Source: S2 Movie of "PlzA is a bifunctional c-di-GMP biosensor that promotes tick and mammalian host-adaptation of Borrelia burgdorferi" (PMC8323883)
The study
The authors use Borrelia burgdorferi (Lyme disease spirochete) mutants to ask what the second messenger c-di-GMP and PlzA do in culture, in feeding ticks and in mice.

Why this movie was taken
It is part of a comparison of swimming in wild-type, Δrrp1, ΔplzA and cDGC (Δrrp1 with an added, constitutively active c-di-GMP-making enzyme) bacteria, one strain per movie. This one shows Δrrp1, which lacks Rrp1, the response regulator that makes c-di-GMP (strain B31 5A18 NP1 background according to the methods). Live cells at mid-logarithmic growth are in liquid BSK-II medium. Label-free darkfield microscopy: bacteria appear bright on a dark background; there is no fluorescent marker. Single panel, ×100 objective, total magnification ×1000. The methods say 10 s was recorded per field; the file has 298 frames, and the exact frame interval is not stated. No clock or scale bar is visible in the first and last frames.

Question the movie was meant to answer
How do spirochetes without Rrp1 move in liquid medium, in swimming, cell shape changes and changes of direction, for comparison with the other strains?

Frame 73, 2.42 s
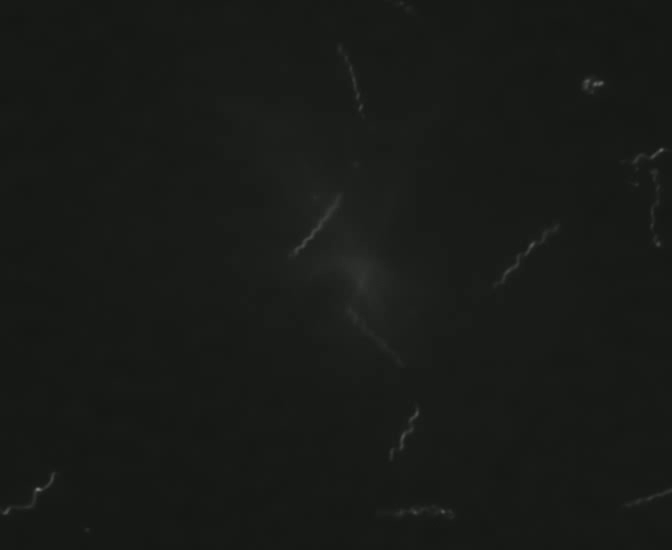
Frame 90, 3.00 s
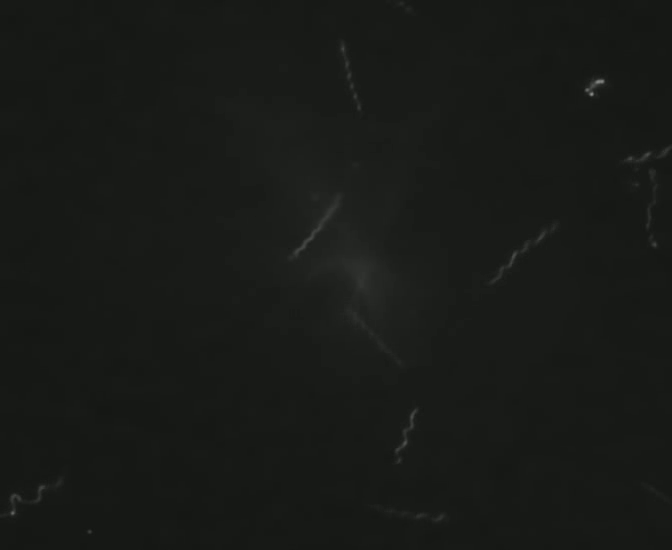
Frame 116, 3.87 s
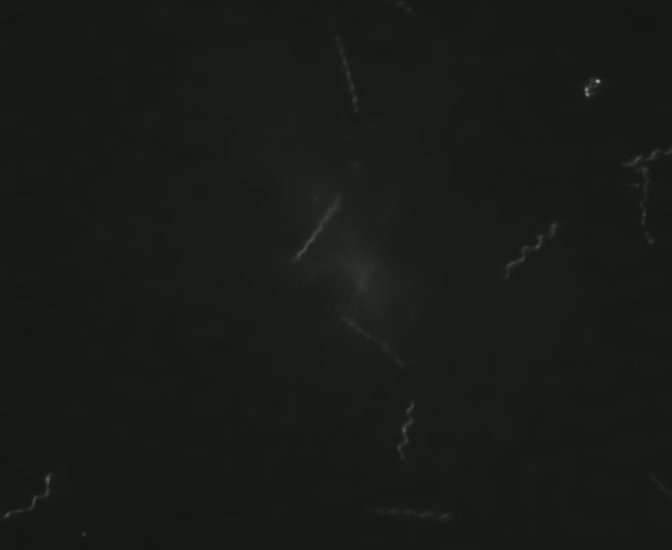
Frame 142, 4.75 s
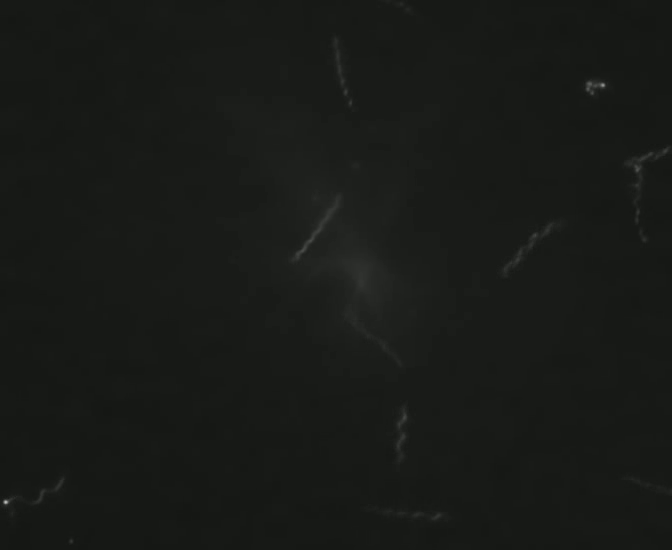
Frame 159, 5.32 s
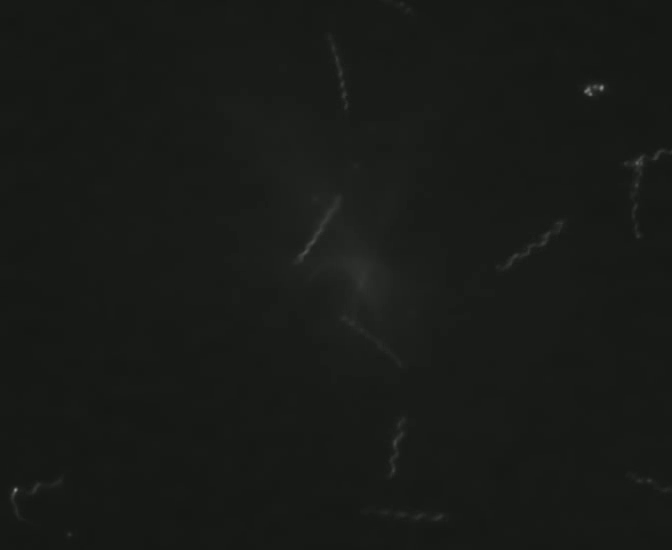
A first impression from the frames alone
The two wave directions give unequal travel in the same cell. Seen: with the wave running toward the bottom cell (about 1.7-3.6 s, roughly 5 per second) the cell moves back by less than a tenth of its length. With the opposite wave (about 4.85-7.78 s, roughly 5-8 per second) it covers nearly a body length. At the later speed, the first interval should have given more than half a body length. Established: a spirochete moves opposite to its propagating wave. Inference: wave reversal and productive reversal may be separable, so a mutant could reverse its wave yet run well in only one direction. This could help explain why cited studies disagree about reversal in this mutant. A temporary tether, unequal engagement of the two bundles or background drift could give the same result.

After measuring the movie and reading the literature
Uneven swimming per wave in one mutant cell
One Lyme bacterium lacking Rrp1 moved little during one spell of body waves and far during an opposite spell, but a brief later spell in the first direction moved it further per wave, and two wild-type bacteria also stalled and then swam with the same wave direction, so a lasting one-way swimming defect is not shown.

A spirochete swims by sending a wave along its body and should move the opposite way. The first reader saw one Δrrp1 cell gain almost nothing from waves running one way and a body length from waves running the other way, and asked whether this mutant can reverse its wave without reversing productively.

What is missing comes first. Drift at the cell's depth, height above the glass and adhesion cannot be measured, no other Δrrp1 cell could be measured in both directions, and the focal cell gives one long bout per direction. The cause is therefore untested.

The observation holds for this one cell. A straightened kymograph shows oppositely sloped stripes separated by pauses in which the cell shortens and the wave stops. With the wave toward the lower end (frames 52-108) it made about 10 cycles and moved 4 px; with the opposite wave (138-244) about 24 cycles and 66 px. That is 0.4 against 2.9 px per cycle. Subtracting a drift of 3 px/s leaves 1.0 against 2.4; 5.5 px/s leaves 1.5 against 2.0. The difference is probably real but smaller than first described.

The reading as a one-way defect is not supported, though a direction effect is not excluded. A later bout in the poor direction (286-298) moved the cell 2.3 px per cycle end to end, or about 1.5 by linear fit; it has under two cycles. Inside the slow bout the yield rose from near zero to 0.9 without a change of direction. In 2 of 2 wild-type cells, stalled and productive stretches share one wave direction: cell B waved for over a second with no travel and later gave 3.7 px per cycle; cell A ranged from about zero to 2.6-4.4, although part of its pattern is undersampled in time.

Against this, both upward bouts of the focal cell were productive and one of two downward bouts was poor; wild-type cell B stalled in only one of its directions (2 of 4 windows against 0 of 2); and the wild-type stalls may be attachment. I infer, at about 60%, changing contact or drag. In the slow bout no end is rigidly fixed; the cell pivots near its middle while the lower end barely advances.

The source paper gives no such measurement; it says the mutant runs faster, flexes less and is essentially locked in run mode, and Fig 3 has no motility plot. This cell paused and reversed its wave three times in ten seconds, whereas earlier work is cited as finding no reversal. That is one cell, and a side observation.

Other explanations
1. Background drift as main cause, about 20%: 5.5 px/s along the axis would cut the ratio to 1.4. True drift unmeasured.
2. Temporary tether of the lower end: for, it moves only -0.28 px/s axially while the cell lengthens from 59 to 62.5 px; against, it moves sideways at 3 px/s and the cell pivots about its middle. Weak contact is included in the best explanation.
3. Intrinsic difference between directions, such as unequal bundles at the two poles, about 15%: for, 2 of 2 upward bouts productive, 1 of 2 downward bouts poor; wild-type cell B stalled only in one direction. Against, the last downward bout gave 1.5-2.3 px/cycle, and stalled and productive windows share one direction in 2 of 2 wild-type cells.
4. Rrp1-specific uncoupling of reversal from running, about 3%: no other Δrrp1 cell could be measured in both directions; 2 of 2 wild-type cells stall too.
5. Wave direction misread through frame-rate aliasing: excluded for the focal cell.

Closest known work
PMC4013479 (passages read), nearest: review stating that wild-type Borrelia run, flex/pause and reverse by asymmetric motor rotation, and that the rrp1 mutant was reported (Kostick 2011) to fail to reverse. Same: run-pause-reverse behaviour. Differs: no travel per wave by direction; this one Δrrp1 cell does reverse its wave. Left as new: only a per-wave measurement in one cell.
PMC5318424 (passages read): transient tethering and dragging on endothelium, heterogeneous motility in gelatin (citing Harman 2012). Differs: vessel walls or gelatin, not liquid under a coverslip.
PMC7434897 (passages read): Leptospira reversals at gel borders; swimming force falls linearly as speed rises, force varying with load. Differs: other genus.
PMC3286914 (Harman 2012) and a guessed id, PMC3124615, were requested but are not in the open collection. Kostick 2011 and Li 2002 were not found by search.

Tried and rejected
A first tracker cut off the top of the cell and merged it with its neighbour; replaced (endpoint spikes remain near frames 200-215). Automatic dot tracking for drift jumped and was not used. Other Δrrp1 cells: the right cell tracked only from frame 163, mostly one wave direction; top and bottom cells gave weak wave signal. ΔplzA: one cell not tracked, two without readable waves. Focus proxy: slow bout in focus (width 4.1 px), start of fast bout blurrier (5.5), later fast bout in focus (4.0-4.2) at 2.5-2.6 px/cycle, so focus alone does not explain the difference.

